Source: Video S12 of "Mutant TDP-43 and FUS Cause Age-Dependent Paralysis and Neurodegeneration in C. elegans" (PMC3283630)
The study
The authors made transgenic worms expressing full-length, untagged human TDP-43 or FUS, wild type or ALS-linked mutant, in the 26 GABAergic motor neurons under the unc-47 promoter, and compared their movement and neurons with those of control strains.

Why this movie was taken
It belongs to a liquid culture motility assay. Age-synchronised young adults were placed in 96-well plates (20 µl and 20-30 worms per well) at 20°C on a shaker, and motility was assessed by stereomicroscopy. This strain is a control carrying unc-47p::GFP, with GFP in the same neurons and no TDP-43 or FUS transgene. It is filmed after 6 h in liquid; a companion movie shows time 0. Single greyscale view of part of one well; no fluorescence is shown and no clock or scale bar is printed. The methods give 300 frames per second, but the playback timing of this 299-frame file is uncertain.

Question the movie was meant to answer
How do worms expressing only GFP in these motor neurons move after 6 h in liquid?

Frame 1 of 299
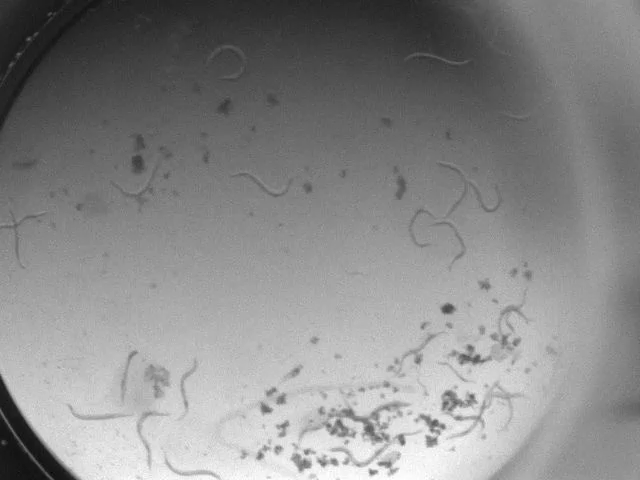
Each worm here is a young adult *C. elegans* whose swimming depends on body-wall muscle, driven by cholinergic motor neurons and restrained by GABAergic ones. From other work, when cholinergic neurons contract one side, they also excite DD or VD neurons that release GABA onto the opposite side, relaxing it so the body can bend. Stretch feedback and coupling along the nerve cord help propagate the bends, and in liquid these normally become rapid, alternating C-shaped thrashes. The unc-47 promoter, from the vesicular GABA transporter gene, targets GFP to these inhibitory neurons. This control therefore asks whether transgene expression and 6 h of swimming alone impair movement, the baseline for judging TDP-43 and FUS.

About twenty worms lie across the well, some crossing one another near dark clumps that are probably bacteria or debris. Their bodies are smoothly curved rather than uniformly rod-straight: one in open liquid is bent nearly into a ring, others form C or shallow S shapes, and a few are almost straight. This variety fits animals caught at different phases of bending, with muscle able to shorten on one side, but a paralysed worm can also rest curved. Whether they are thrashing, and how vigorously, must come from later frames.

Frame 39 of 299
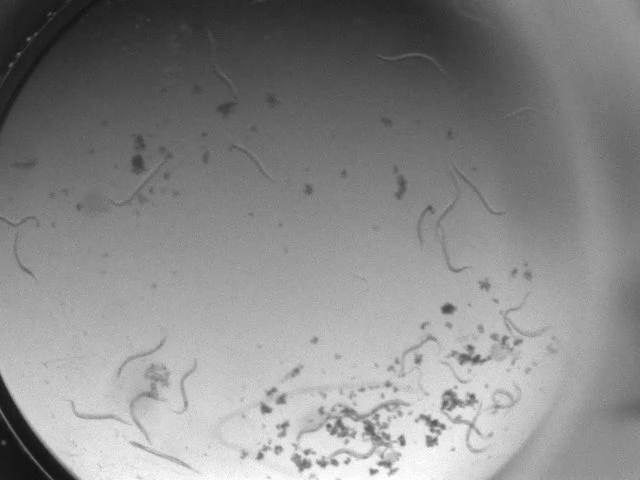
Many of these control worms are actively thrashing, which settles the question left open at the start: their motor circuit still produces alternating bends after 6 h in liquid. The worm near the centre of the well passes through S and C shapes, and the one near the upper rim goes from a U to the opposite arch and back. Nearby clumps stay put, so muscle rather than fluid flow moves these bodies. Each reversal needs contracted muscle to let go as the opposite side shortens, so cross-inhibition by the GFP-expressing DD and VD neurons is probably working, although GABA release is not seen here.

Activity differs between worms. The ring-shaped animal tightens, then uncoils into a long, shallow S, whereas an S-shaped worm beside the lower-left clump and some among the debris barely change. They may be in quiescent bouts, known from other swimming worms, or feeding, tired or hindered; a short interval cannot separate these.

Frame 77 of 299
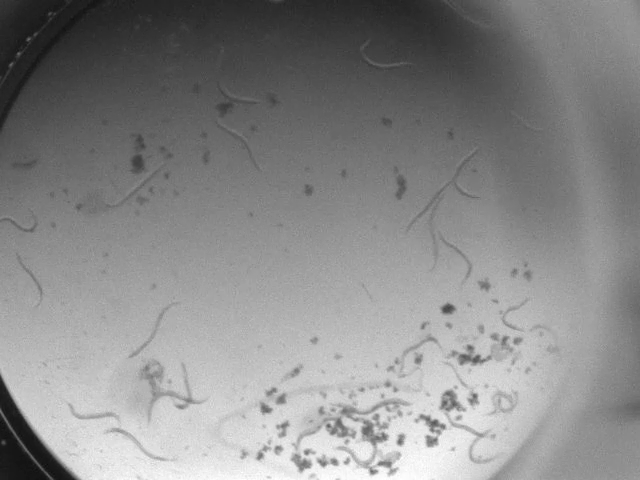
Alternating muscle contraction is being sustained over repeated cycles. The worm near the upper rim flips between opposite arches several times, completing a full cycle in roughly 14-16 frames. Adult *C. elegans* usually thrash at about 2 Hz in other work, so this file probably plays near 25-30 frames per second; at a true 300, the beat would be implausibly fast. Worms lacking GABA transmission swim more slowly and less symmetrically (PMC7986531), so this quick, even alternation fits DD and VD neurons that still work despite their GFP load.

Thrashing yields uneven travel: the central worm beats but drifts only a little, while the one above the lower-left clump pulls clear of it.

The S-shaped worm beside that clump, which I listed as nearly still, holds its shape until a thrashing neighbour lies along it at about frames 60-66. Its upper half is then left straight while its lower end is folded under more tightly, so it ends as a hook. The change comes only while the neighbour sweeps against it, so pushing is likelier than a touch response. Several worms in the debris still hold their bends, so activity remains mixed.

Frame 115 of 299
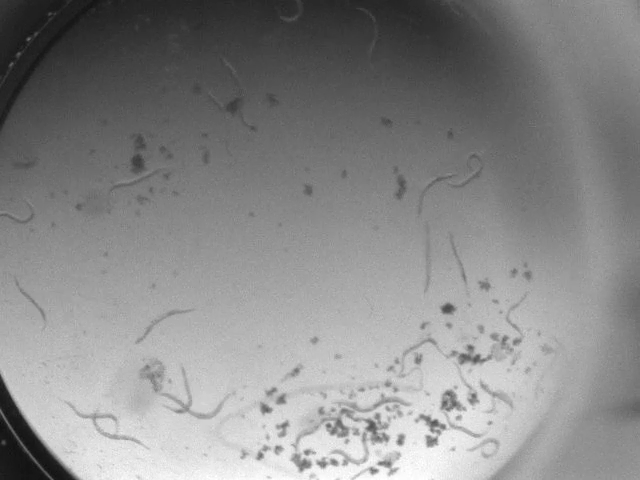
The motor circuit keeps up its alternation in several worms: the one near the left edge switches between an L-shaped bend and a straighter posture about every six frames, matching the cycle seen earlier. The worm near the upper rim still reverses its arch as it moves. To the right of centre, crowded worms separate and one hooks one end tightly, so its muscle can still shorten strongly on one side and propulsion can still move animals apart.

The worm above the lower-left clump weakens for a while: from about frame 85 it shows only shallow bends and hardly travels, although it was reversing deep curves before. Either its motor drive drops or it has turned so that part of its bending points toward the viewer.

Beside that clump, a neighbour thrashes across the quiet hooked worm, looping and opening, yet that worm never joins in. Its reshaping therefore looks like passive pushing, although contact alone need not end a quiescent bout. At lower left, a different worm keeps a downturned end while a second slides across it. Among the debris, some animals hold their bends, but others coil and uncoil, so obstruction alone probably does not explain the stillness.

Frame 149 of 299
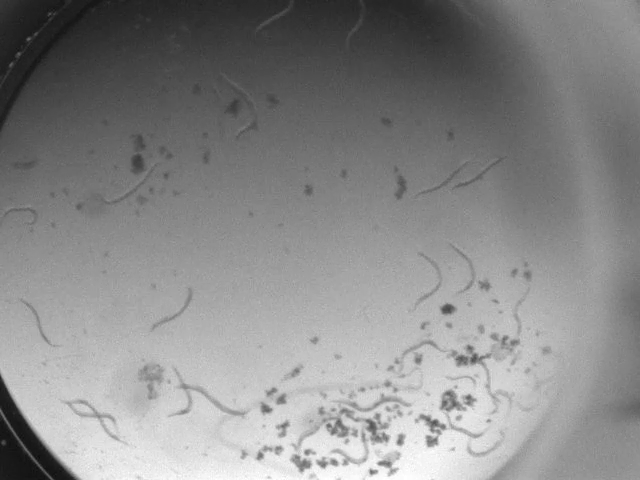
Apparent stillness has more than one cause in these control worms. Below the crowded pair right of centre, one animal looks straight until about frame 138 while its neighbour flips its bend. Yet its lower end darkens and fades about once per thrash, and its outline changes length, so it is probably bending toward and away from the viewer rather than resting. It then curves into a clear C in the plane of view. Near the lower-right wall, another holds a tight ring for about 18 frames, longer than one thrash cycle, then opens into a wide arc. That one is a real hold: muscle stays short on one side and then lets go, so fixed paralysis does not fit.

The left-edge worm keeps its rhythm, and the one above the lower-left clump, which had been bending only shallowly, returns to deep reversals from about frame 121. Its weak spell was therefore temporary. Right of centre, one worm folds into a hairpin and straightens again, showing strong but releasable one-sided contraction.

Other animals differ: one beside the upper-left clumps changes from a shallow S to an arc far more slowly than a thrash, and several in the debris keep their bends. The motor programme is probably engaged at different levels across the well.

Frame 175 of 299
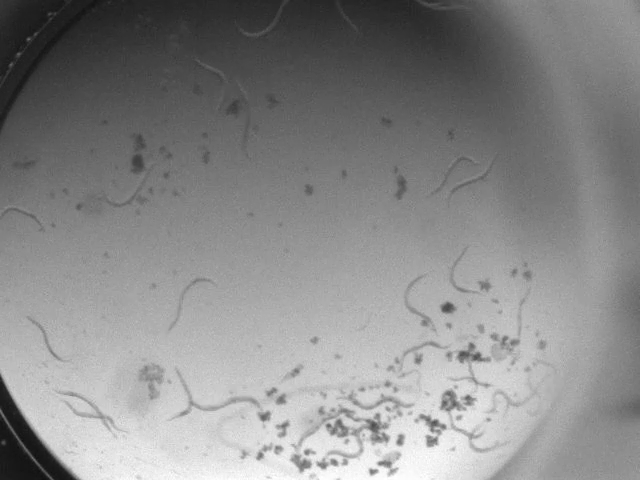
Rhythmic alternation continues at slightly different tempos between worms. The left-edge worm returns to the same L-shaped bend after about 13-14 frames, while the thrasher beside the motionless hooked worm at the lower-left clump repeats its arch after about 18. A spread like this is plausible because each worm's motor circuit sets its own rhythm through sensory feedback and arousal state.

The hooked worm beside the clump stays nearly unchanged while that neighbour beats against it, so repeated contact does not rouse it. Deep quiescence, exhaustion or impaired muscle all remain possible.

Below the crowded pair right of centre, one worm reverses its C repeatedly while its companion, the animal that had looked straight, makes a single slower reversal. Both now bend both ways within view, so that companion was never paralysed, and its current rhythm is slow. The ring-forming worm near the lower-right wall coils again, then opens, showing repeatable contraction and release. Several worms in the debris still hold their bends, so the split between vigorous and quiet animals persists.

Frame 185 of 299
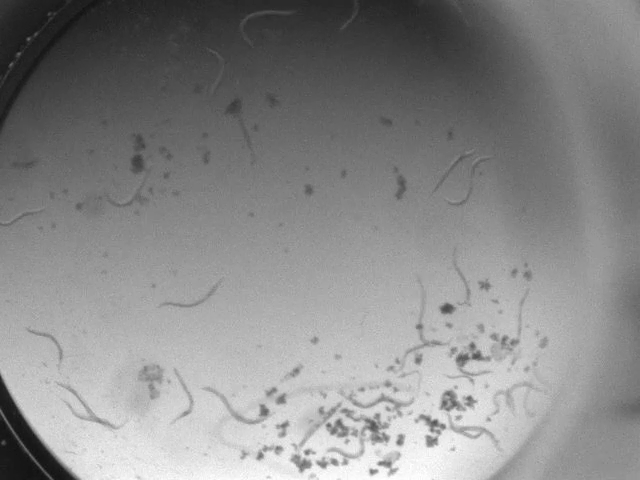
A bend travelling along the body, rather than the whole animal simply flipping, now shows how these motor circuits produce a thrash. In the worm above the lower-left clump, one end curves first, the body arches into an inverted U, the bend reaches the other end while the first end straightens, and the opposite curvature follows, all within about 10 frames. Local muscle must therefore release in sequence, which fits coupled excitation, stretch feedback and GABAergic cross-inhibition, though no neuron is seen acting. If it is swimming forward, the leading end is probably the head.

Below the crowded pair, one worm reverses its C early while its companion again lags, reversing only near the end, so the difference in tempo persists. The thrasher pulls away from the hooked worm beside the clump, which keeps its shape, so steady contact was not what held it bent. At lower left, the separate worm whose end had pointed down now carries that end turned up; a second animal partly hides the change, but this is a slow bend rather than full stillness. A far smaller, faint body nearer the well's middle curls and straightens; it may be a larva and should not count among the adults.

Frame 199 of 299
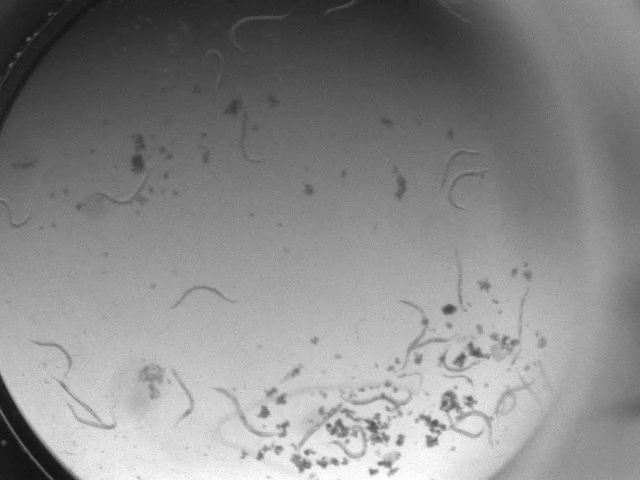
The vigorous swimmers complete about one more thrash, so their muscles still alternate on time. A worm now swimming at the upper rim, a second animal that came in from the edge, goes from one arch through an S to the opposite arch and back in about 14 frames. The left-edge worm, now further down the well, keeps the same period.

The worm above the lower-left clump also reverses its curvature, but midway its body looks much shortened, with a dark tip. Its muscles cannot shorten it that much end to end, so it has probably tilted or bent toward the viewer. Flat-view posture can therefore understate bending, including in apparently straight worms.

Below the crowded pair, one worm bends into a C and then curls its free end the opposite way, while its companion only relaxes its curve toward straight. That supports different levels of motor drive in neighbours sharing the same liquid. The hooked worm beside the clump holds its shape. In the debris, a wavy worm gradually turns its free end up, so its muscle is acting, only far more slowly than in a thrash.

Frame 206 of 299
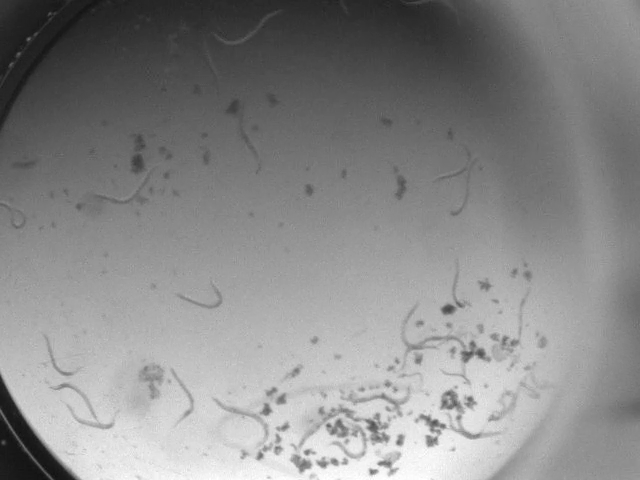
Muscle hands over from one side to the other within half a thrash, about seven frames, in several worms, so reversal speed still shows no sign of fatigue. The upper-rim worm passes through an S to the opposite arch. In the worm above the lower-left clump, one end curls the new way first while the rest flattens, and the new bend then deepens there, consistent with sequential release and contraction along the body. GABAergic cross-inhibition probably sharpens this switch.

The crowded pair right of centre begin as nested, matching Cs and end crossed, reversing at nearly the same time. Contact can synchronise swimmers in other work, but one shared half-cycle could be coincidence. Below them, one worm reverses its C fully while its companion only curls one end.

At lower left, two worms lie together: the upper one arches away while the lower one keeps its upturned end. The worm beside the clump remains still, and the wavy one in the debris changes only slightly, so slow and inactive animals still share the well with vigorous ones.

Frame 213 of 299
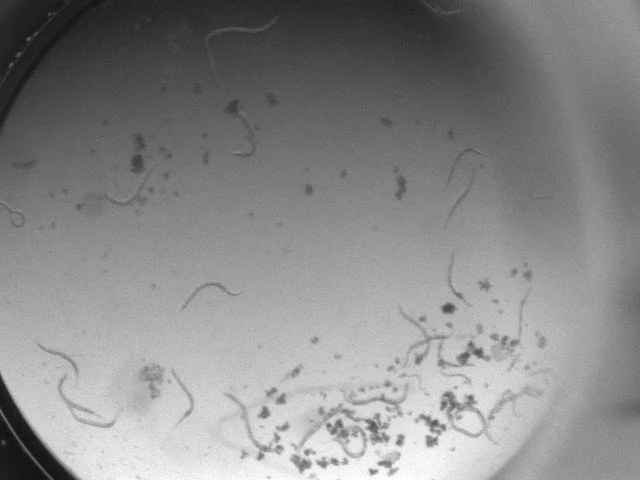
The motor circuit completes another half-thrash in about seven frames in several animals, so timing still shows no run-down. In the worm above the lower-left clump, one end curls over first, the body passes through an S, and an inverted U then spreads along it. This again fits sequential contraction and release, with GABAergic relaxation probably helping each side let go.

Of the two worms lying together at lower left, the upper one changes from an arch to an opposite C, while the lower one keeps its upturned end. Contact with a beating neighbour does not set the lower worm's posture.

The crossed pair right of centre uncrosses with unlike shapes, one arched and one nearly straight, weakening the case for synchrony. At the debris edge, one worm reverses its C while crossing another. Near the lower-right wall, a thrasher arches over a curved, motionless worm so that the two outline a ring; the thrasher is reversing and its partner is not. Debris and contact therefore do not block bending. The worm beside the clump stays still, and an S-shaped worm at the bottom of the debris is slowly curling up.

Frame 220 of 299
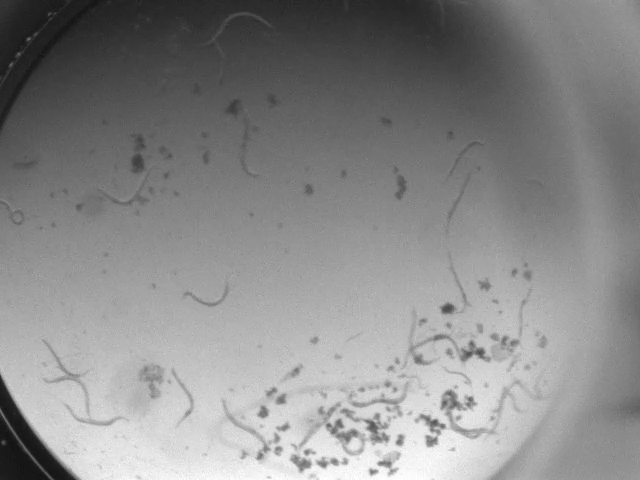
The vigorous worms complete another half-thrash. In the worm above the lower-left clump, the end that led the last reversal curls the new way first, the body passes through an S, and the arch becomes a U. Seeing the same end lead twice supports bends travelling in a consistent direction, and if it is swimming forward that end is probably the head.

The lower worm at lower left changes its bend again: its upturned end flattens and starts to turn down while its neighbour reverses beside it. Active relaxation or a push could do this, but its body is not fixed in one shape. Near the lower-right wall, the thrasher swings down onto its still, curved partner, so one motor circuit reverses fully while the other does nothing. Below the dark clump in the upper part of the well, another worm straightens and swings its free end to the other side.

At the bottom of the debris, one worm closes from an open curve into a tight ring over many frames, a one-sided contraction much slower than a thrash. The wavy worm above it keeps raising its free end. The worm beside the lower-left clump holds still, and the one by the upper-left clumps barely bends. Vigorous, slow and quiet states therefore coexist, with their cause unresolved.

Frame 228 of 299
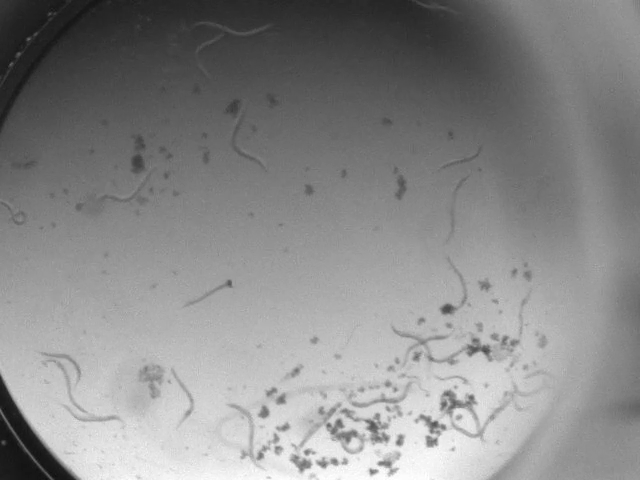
The vigorous swimmers finish another half-thrash in eight frames, so alternating contraction and release keep the same tempo. Two worms crossed at the debris edge both reverse curvature, ending as an open X, so contact does not stall the muscle handover.

In the worm above the lower-left clump, the right-hand end again curls first and the U becomes an S; the body then looks short and straight, with a dark tip. This repeats the foreshortening seen earlier, about 35 frames before. That end is probably turning toward or away from the viewer, so the bend is hidden rather than lost.

The thrasher near the lower-right wall returns to its arch, about 15 frames after the last one, while the curved worm it lies over still does not move. At lower left there are three worms, two bending above a third whose end now turns down. At the upper rim, a second worm now crosses the thrasher there, and both bend.

The worm at the bottom of the debris stays tightly coiled and the one beside the lower-left clump remains still, so the split persists.

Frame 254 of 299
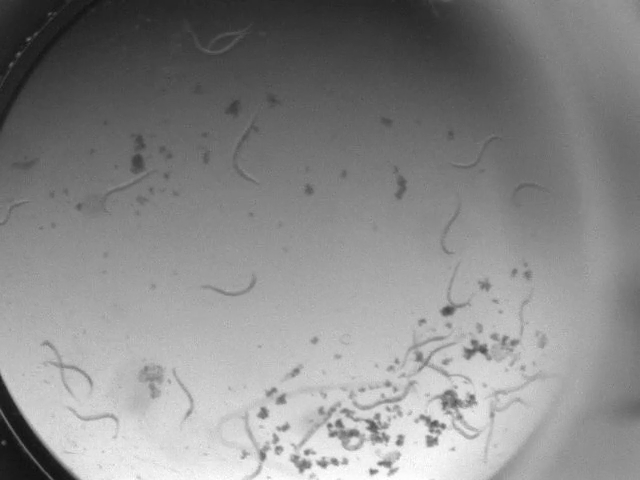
The motor circuits keep alternating, but at clearly different tempos. The worm above the lower-left clump recovers full bends after its foreshortened phase, going from arch to U, then repeating both about 13 frames later. Below the dark clump in the upper well, another worm opens its C, holds an opposite hook for about eight frames, then returns to the first C, taking roughly 26 frames. Its muscles still hand over, so this is a slower rhythm rather than paralysis, probably from lower motor drive or arousal.

The lowest worm at lower left curls its downturned tip under, opens it, then curls it again about 14 frames later, the last time clear of its neighbours. That favours active muscle over pushing. The tip repeats at about the thrash period while the rest of the body holds one shape, so the rhythm seems confined to one end.

Near the dark spot at the debris edge, the slow companion straightens, then hooks only its lower end. The worm beside the lower-left clump, the curved one near the lower-right wall and the coiled one in the debris remain essentially still, and the wavy one has stopped changing, their cause unresolved.

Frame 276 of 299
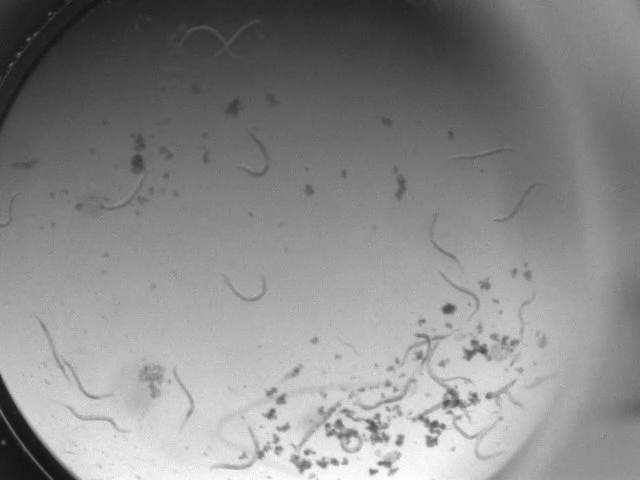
The motor circuits keep their separate tempos even between touching neighbours. Just above the dark spot, one worm forms a deep C, swings into the opposite curve and returns to a C within about 16 frames. Its slow companion holds a hooked lower end for roughly the first third of the interval, then passes through an S and ends bowed the other way. Contact does not entrain it, which further weakens the case for synchrony. The worm below the upper dark clump likewise spends most of the interval on one reversal, so slow drive remains likelier than lost contraction.

The worm above the lower-left clump again looks short with a dark tip, then arches and returns to a U after about 21 frames rather than 13-14. The extra time is about one half-thrash, so probably one bend was made toward the viewer and went unseen; this does not show fatigue.

At the debris edge, a worm coils tightly and reopens. The worm beside the clump, the wavy one and the coiled one in the debris stay still.

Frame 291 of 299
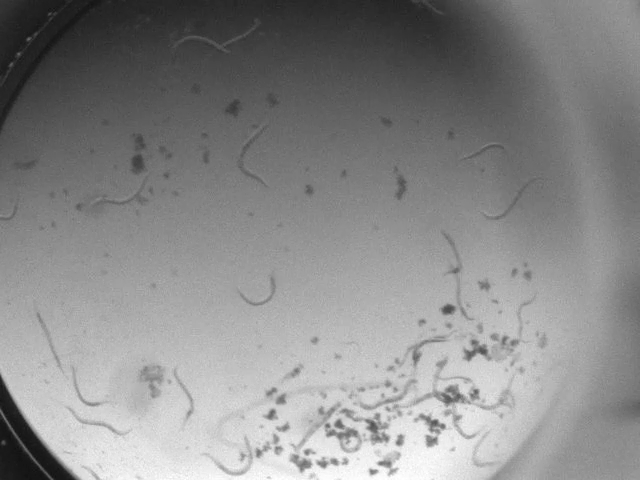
The fastest motor circuits still produce full thrashes at the earlier tempo. The worm above the lower-left clump goes from U to arch and back in about 13 frames, so its previous 21-frame cycle was not lasting slowing. Its right-hand end again turns first, consistent with bends travelling along the body as each side contracts and then relaxes, probably helped by DD and VD inhibition. Near the right wall, one worm passes from S through an arch and hook to S again. The worm above it looks straight, short and dark-tipped for several frames before an arch reappears, so it too probably bends out of the flat view.

The worm below the upper dark clump needs the whole interval to open its C and form the opposite bend, keeping its slower rhythm. Above the dark spot, the faster worm sweeps onto its bowed companion; they then overlap too closely to tell active straightening from pushing.

At the upper rim, the two crossing worms each go on changing their bends. The worm beside the clump and the wavy one remain still, their cause unresolved.

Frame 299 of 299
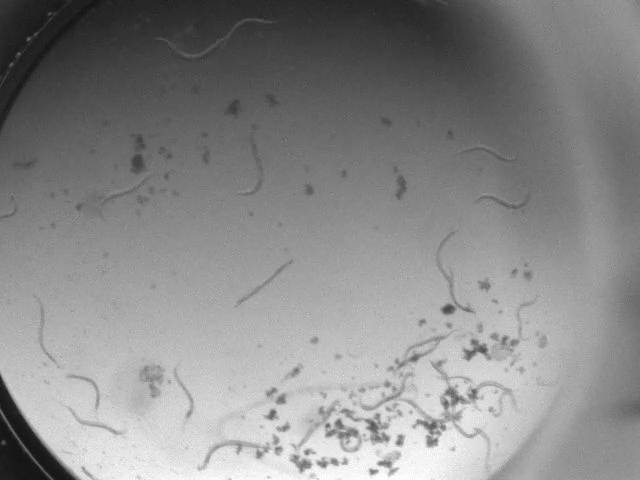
The motor circuits are still producing full reversals when the movie ends, so most of these GFP controls swim well after 6 h. In about eight frames the worm at the lower edge of the debris goes from U to arch, and both right-wall worms deepen their bends and then release into opposite S shapes. The worm below the upper dark clump also reverses within eight frames, so its slow rhythm was a changeable state rather than a fixed defect.

The worm above the lower-left clump opens its U but then stays straight and slightly shortened. It is probably bending toward or away from the viewer, though a brief pause is possible.

The former hook worm flattens little further, and the worm beside the clump and the wavy one stay still, their cause unresolved. Fast alternation fits working GABAergic relaxation. This clip alone cannot show whether 6 h reduced vigour; that needs thrash counts against time 0.

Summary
Cholinergic neurons contract body-wall muscle on one side while GABAergic DD and VD neurons relax the other, and from other work feedback and coupling carry each bend along the body. Without GABA transmission, worms swim more slowly and less symmetrically (PMC7986531). No neuron or transmitter is visible here, so working inhibition is inferred from the speed of alternation. By frame 39 many worms were alternating C and S shapes. The vigorous swimmers kept a cycle of roughly 13-18 frames to the end, or about 2 Hz if the file plays at 25-30 frames per second. At frames 175-185 and 206-228, bends started at one end and travelled along the body, indicating sequential contraction and release.

Activity was mixed. The worm above the lower-left clump bent only shallowly at about frames 85-118 and then resumed deep reversals. One near the lower-right wall held a ring for about 18 frames and opened. A lower-left worm turned its end from down to up and down again over many frames. One below the upper dark clump cycled in about 26 frames, then reversed within eight by frame 299. In the debris, a wavy worm shifted slowly before stopping, and another curled into a tight ring by about frame 220 and kept it. The worm beside the lower-left clump was reshaped only while a neighbour pushed it and held one shape from about frame 180. Fast swimmers showed no lasting slowdown.

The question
The movie answers this clearly in kind and partly in degree. After 6 h in liquid, most GFP-only worms still swim by repeated, full side-to-side thrashes, and a minority are slow, coiled or still. Frames 39-77 show sustained alternation, 206-228 show successive half-thrashes in seven or eight frames, and 291-299 show that vigour persists to the end. GFP in these neurons and 6 h in liquid therefore do not abolish swimming. In the strain's time-0 companion movie, bends repeat about every 18 frames against about 16 here by the same rough measure. Tempo in clear swimmers therefore shows no sign of falling, if both files play at the same rate. This does not count how many worms swim at each time, nor can this clip say whether TDP-43 or FUS impairs swimming, because no such strain is shown. Overlaps, debris, hidden bends and uncertain playback speed limit counting.

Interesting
First, vigorous, slow and quiet worms share one well, and some lapses reverse. Wild-type worms alternate swimming with quiescence in liquid, and food lengthens the quiet bouts (PMC2834598), so quiescence near bacterial clumps is plausible, though fatigue could also explain it. I am confident of the mixture but unsure of its cause. Longer tracking with gentle touch or light, with and without bacteria, would separate these.

Second, tempo differs between touching neighbours and changes within one worm (frames 254-299). Near the lower-right wall, a thrasher beat over a curved worm that never moved (frames 199-244). This suggests individually set motor drive rather than contact entrainment. My confidence is moderate, as few cycles were seen. Isolated versus paired worms could be tracked, with calcium imaging of motor neurons and muscle.

Third, some apparent pauses are probably thrashes seen end-on. The worm above the lower-left clump looks short with a dark tip around frames 191, 227, 262 and 297, about every 35 frames, and its cycles there last about 21 frames, roughly one hidden half-thrash longer than usual. An apparently straight worm right of centre (frames 101-138) darkened at its tip about once per thrash. Flat-view scoring would miss such bends. My confidence is moderate. Two-angle filming or a shallow chamber would test it.

